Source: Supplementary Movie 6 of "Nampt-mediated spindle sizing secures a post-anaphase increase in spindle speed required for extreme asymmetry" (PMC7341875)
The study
The authors deplete Nampt, an enzyme that makes the coenzyme NAD, in mouse oocytes with a morpholino, film the meiotic divisions live, and test what Nampt does for the spindle and for the unequal division that produces a large oocyte and a small polar body.

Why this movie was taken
It is the control case, a mock-depleted oocyte (injected at the GV stage with a standard control morpholino) filmed around anaphase of meiosis I, for comparison with Nampt-depleted oocytes. Green is SiR-tubulin, a dye labelling spindle microtubules; red is H2B-RFP, labelling chromosomes; overlap looks yellow. Grey is brightfield. There is a single panel. Fluorescence is a maximum projection of a confocal z-stack (50 µm deep, 3.5 µm steps), merged with one brightfield plane. Stacks were taken every 5 min; the printed clock is h:min relative to anaphase-onset and runs from -00:05 to 00:35 (9 frames). No scale bar is visible in the frames shown.

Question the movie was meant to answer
In a control oocyte, how do the spindle, the chromosomes and the cell outline change around and after anaphase-onset, and how do their positions relate to one another?

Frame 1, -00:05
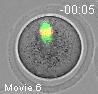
The oocyte is five minutes from anaphase I and still in metaphase, with its division machinery already off-centre. H2B-RFP marks the paired homologous chromosomes in a compact band across the middle of the SiR-tubulin-labelled spindle, so they are aligned and not yet separating. The barrel-shaped spindle lies roughly end-on to the nearest cortex, its outer pole separated from the membrane by only a narrow strip of cytoplasm. The cell is still round within its zona pellucida, with no bulge or furrow.

In other mouse oocyte work, this spindle assembles without centrioles and moves from near the centre to the cortex largely by actin-based forces, while chromatin-derived Ran-GTP signals help polarise the overlying cortex. Once the spindle checkpoint is satisfied, APC/C triggers destruction of securin and cyclin B1; separase then cleaves arm cohesin, releasing the homologs. Cytokinesis near the cortex should put one set into a small polar body and leave the other in an egg that keeps most of the cytoplasm.

This control asks how spindle position, chromosome separation and cortical shape are coordinated when Nampt, and presumably NAD supply, is intact. The migration itself preceded this frame, so its off-centre position is only the starting point here.

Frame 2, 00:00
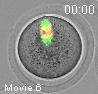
Anaphase I has begun: the homologs are coming apart and the spindle is lengthening within the same five minutes. The single compact H2B-RFP band has spread along the spindle axis into a broader zone, with signal building toward both poles and a patchy middle. The two sets are therefore only starting to part, and some chromosomes may lag briefly. Separase has probably just cut arm cohesin, letting kinetochore fibres pull the homologs poleward.

The SiR-tubulin spindle is roughly a quarter longer and slightly slimmer, and its inner end is more tapered. It extends at both ends, so this looks like elongation rather than the whole spindle moving outward. Sliding of antiparallel midzone microtubules by kinesins is a likely driver, though the movie cannot show it. The outer pole now almost meets the cortex, closing most of the cytoplasmic strip seen earlier. The oocyte has no clear bulge or furrow, so segregation starts before visible polar body formation.

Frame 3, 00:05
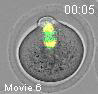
The homologs have separated fully and the cortex has responded with the first polar body protrusion, all within five minutes. H2B-RFP now marks two compact sets with a chromosome-free, SiR-tubulin-rich midzone between them, so the possible laggards at 00:00 have resolved. Little microtubule signal remains beyond either set and the spindle is no longer overall, so this step looks mainly like anaphase A: kinetochore fibres shorten and draw chromosomes to the poles.

The cortex over the outer pole bulges into a clear, granule-poor dome, with the outer set at its base and the inner set deep in the oocyte. The dome reaches only where the cortex was before: the oocyte body has shortened by about a tenth along the spindle axis and slid back inside the zona, carrying the spindle with it. The spindle's midpoint is therefore no farther from the rear cortex than at 00:00. In other mouse oocytes, cytoplasmic formin-nucleated actin pushes the spindle outward after anaphase onset and is needed for protrusion (PMC6168559), whereas first polar bodies can form without the Ran-GTP-dependent Cdc42/N-WASP cortical pathway (PMC3690527). Actin isn't labelled here, so the force behind this dome is unknown.

The membrane is indented at the dome's base, more sharply on one flank, but the midzone is still uncut, so cytokinesis is incomplete.

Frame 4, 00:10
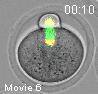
The oocyte is driving its spindle outward and pushing one set of homologs out of its main body. The outer H2B-RFP set, at the base of the bulge five minutes ago, now lies inside a rounded dome. The sets are roughly a third farther apart and the SiR-tubulin midzone between them is longer, which fits anaphase B, probably by midzone sliding. Elongation alone would have pushed the inner set deeper, but it too moved slightly outward, and the point midway between the sets advanced from the rear cortex by about 7% of the oocyte's diameter. The whole spindle is therefore migrating as well as lengthening. In other mouse oocytes this second migration follows CDK1 inactivation and depends on cytoplasmic formin-nucleated actin (PMC6168559); actin isn't visible here.

The dome now projects beyond the original cortex. It remains granule-poor, suggesting that organelles are largely kept in the oocyte, whose body has flattened beneath it.

Indentations now mark both flanks of the base, likely the early actomyosin furrow. They align with the outer end of the midzone, not its middle, so most of the midzone still lies on the oocyte side. The neck is still wide and the midzone continuous, so the cells have not separated.

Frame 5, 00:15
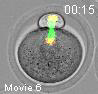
The oocyte is now pinching off the polar body, and its furrow is closing onto the spindle. The SiR-tubulin midzone has narrowed by roughly a third to a waist at the dome's base, where the dark boundary reaches the bundle on at least one side. An actomyosin ring, probably RhoA-driven, is likely compressing the midzone microtubules. They still run through the neck, so abscission hasn't occurred.

The sets are about a sixth farther apart, mostly because the outer homologs moved up beneath the polar body's far membrane; the inner set barely moved and again did not sink deeper. Midway between the sets, the spindle has advanced by another 4% of the oocyte's diameter, so outward migration continues alongside anaphase B.

The furrow now crosses near the midzone's middle. It has stayed almost level at the base of the dome, so the spindle has slid outward through it more than the ring has moved along the spindle. Unequal division here therefore reflects both the spindle's starting place at the cortex and the distance it travelled after anaphase began, as reported in other mouse oocytes (PMC6168559). The polar body widens over its neck without growing taller, perhaps as the closing ring displaces cytoplasm or the zona limits it.

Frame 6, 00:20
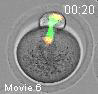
The oocyte holds its furrow around the midzone while spindle elongation slows. The SiR-tubulin bundle is hardly narrower at the neck than at 00:15, but its stretch on the oocyte side appears to have slimmed, so the midzone is now a thin bundle over more of its length. An actomyosin ring is probably gathering midzone microtubules into a midbody. The bundle still crosses without a break, so the two cells remain connected.

The homolog sets end only slightly farther apart, so anaphase B is probably nearly finished. The main movement is now sideways: the outer set slides along the polar body's far membrane and tilts, while the microtubules behind it fan out obliquely from the neck. The spindle axis therefore bends at the furrow. Perhaps the outer set, having run out of room, is deflected by the membrane; uneven ring closure or cortical flow could also turn it.

The inner set has become slightly more compact and its tubulin overlap keeps falling gradually, which may reflect kinetochore-fibre disassembly, though tilting could change the projected overlap. It lies about a fifth of an oocyte diameter below the furrow, within the granule-poor cytoplasm of the oocyte.

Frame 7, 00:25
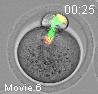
The oocyte has stopped separating its homologs and is dismantling microtubules around the set it will keep. The two H2B-RFP sets are no farther apart than at 00:20, so anaphase B has effectively ended. The inner set has barely moved yet has lost over a third of its remaining SiR-tubulin overlap in five minutes, which strengthens the case for kinetochore-fibre disassembly, probably as CDK1 activity stays low. The outer set still overlaps strongly with tubulin, so the two ends differ, though its tilt could stack microtubules over it in projection.

The midzone persists as a dense bundle between the inner set and the furrow, as expected if antiparallel crosslinkers protect it while other microtubules turn over. Its waist is no narrower than before and still unbroken, so the cells are not visibly severed.

The polar body, little changed in size, has slid sideways along the oocyte by about a tenth of its width, and the neck and bundle lean with it. About half of the outer set's sideways shift is therefore movement of the whole polar body, perhaps from uneven ring closure or cortical tension.

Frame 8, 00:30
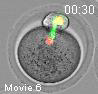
The furrow tightens again around the midzone, which continues to shape a midbody-like bridge. SiR-tubulin narrows by roughly a fifth to a quarter at the neck, between the two dark furrow flanks, so closing actomyosin is probably packing the antiparallel microtubules together there. The bundle remains continuous, so abscission isn't visible.

The homolog sets are now about a tenth closer together, mainly because the outer set has drawn back from the polar body's far membrane toward its middle. The polar body itself barely moved, so this is movement within it. The bend in the spindle axis has partly relaxed, perhaps because elongation no longer pushes the set against the membrane; rotation in depth could also shorten the projected distance.

The inner set has lost about half of its remaining tubulin overlap, while the outer one retains it despite the straighter axis. That weakens tilt as the explanation and suggests that microtubules persist longer around the chromosomes being discarded.

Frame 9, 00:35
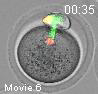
The polar body is rearranging its contents while the oocyte's own chromosomes stay put. The outer homolog set has crossed nearly half the polar body's width in five minutes and now fills a tapered end against the membrane. It passed the middle, so the relaxation of a bent spindle I proposed at 00:30 cannot explain the whole movement. Uneven cortical contraction and cytoplasmic flow could carry the set and reshape the polar body; rotation about the neck is another possibility.

SiR-tubulin now spreads broadly across the polar body, much of it no longer over chromosomes, so microtubules there are not simply a coat around the set. The inner set remains beneath the furrow with little tubulin overlap.

The midzone still runs unbroken through a neck about as narrow as before. By the movie's end, this control has segregated its homologs and formed a small polar body at the spindle's cortical end, but abscission isn't visible.

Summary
A mouse oocyte discards half its homologs with little cytoplasm by dividing around a spindle that starts near the cortex and moves farther out during anaphase. At -00:05 the aligned chromosomes sat on an off-centre spindle that pointed roughly end-on at the nearest membrane. By 00:00 the homologs were parting and the spindle was lengthening, with no bulge visible yet. At 00:05 two compact sets flanked a microtubule midzone, and the cortex above had domed outward. Between 00:05 and 00:15 the whole spindle shifted outward by about a tenth of the oocyte's diameter while the sets kept separating, so the outer set entered the dome (00:10) and reached its far membrane (00:15) without the inner set sinking deeper. By 00:15 the furrow pinched the midzone, probably through an actomyosin ring. Separation slowed at 00:20 and had stopped by 00:25. The inner set gradually lost most of its tubulin signal by 00:30, while the polar body kept abundant microtubules. From 00:30 to 00:35 the outer set swung across the polar body. A narrow midzone bridge still crossed the neck at the end, so abscission was not seen.

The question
The movie answers this clearly for one control oocyte. The spindle begins close to the cortex and roughly perpendicular to it (-00:05). It elongates as the homologs part (00:00), before the outline changes. The dome then forms directly over the outer pole as the oocyte body shortens along the same axis (00:05). The spindle migrates outward and delivers the outer set into the dome (00:10–00:15). The furrow, at the dome's base, closes around the midzone between the sets, leaving a small polar body and a large oocyte whose chromosomes stay about a fifth of a diameter below the furrow (00:15–00:35).

The timing is resolved only to five minutes, and projection hides tilt. The movie doesn't test what causes these relationships, and without depleted oocytes it says nothing about Nampt's role. In other mouse oocytes, migration after anaphase onset depends on cytoplasmic formin-nucleated actin and is needed for protrusion and extreme asymmetry (PMC6168559).

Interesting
1. Microtubules leave the inner set gradually, from about 00:15 to 00:30, but remain abundant in the polar body to 00:35. The small compartment might concentrate chromatin signals or tubulin, or regulate disassembly differently. I'm fairly confident of the difference, but not of its cause; tubulin brightness in the polar body is near display saturation. Another oocyte filmed for this study (Movie 4) also keeps its broadest tubulin mass in a small polar body as the inner half thins. Tubulin immunostaining and EB3 imaging in many oocytes would exclude dye or projection effects.

2. The outer set moves from one side of the polar body to the other between 00:25 and 00:35. Cortical flow, microtubule forces or rotation about the neck could do this. The displacement is clear, but its mechanism and generality are unknown. Faster 3D imaging with an actin reporter, plus acute actin or microtubule disruption after furrowing, would separate these.

3. The furrow meets the midzone's outer end at 00:10 but lies near its middle by 00:15. The furrow stays nearly level while the spindle advances, so the spindle mostly slides outward through it; midzone signals could still fine-tune the ring. I'm moderately confident, given five-minute sampling. Imaging membrane, active RhoA and a centralspindlin marker together would test this.

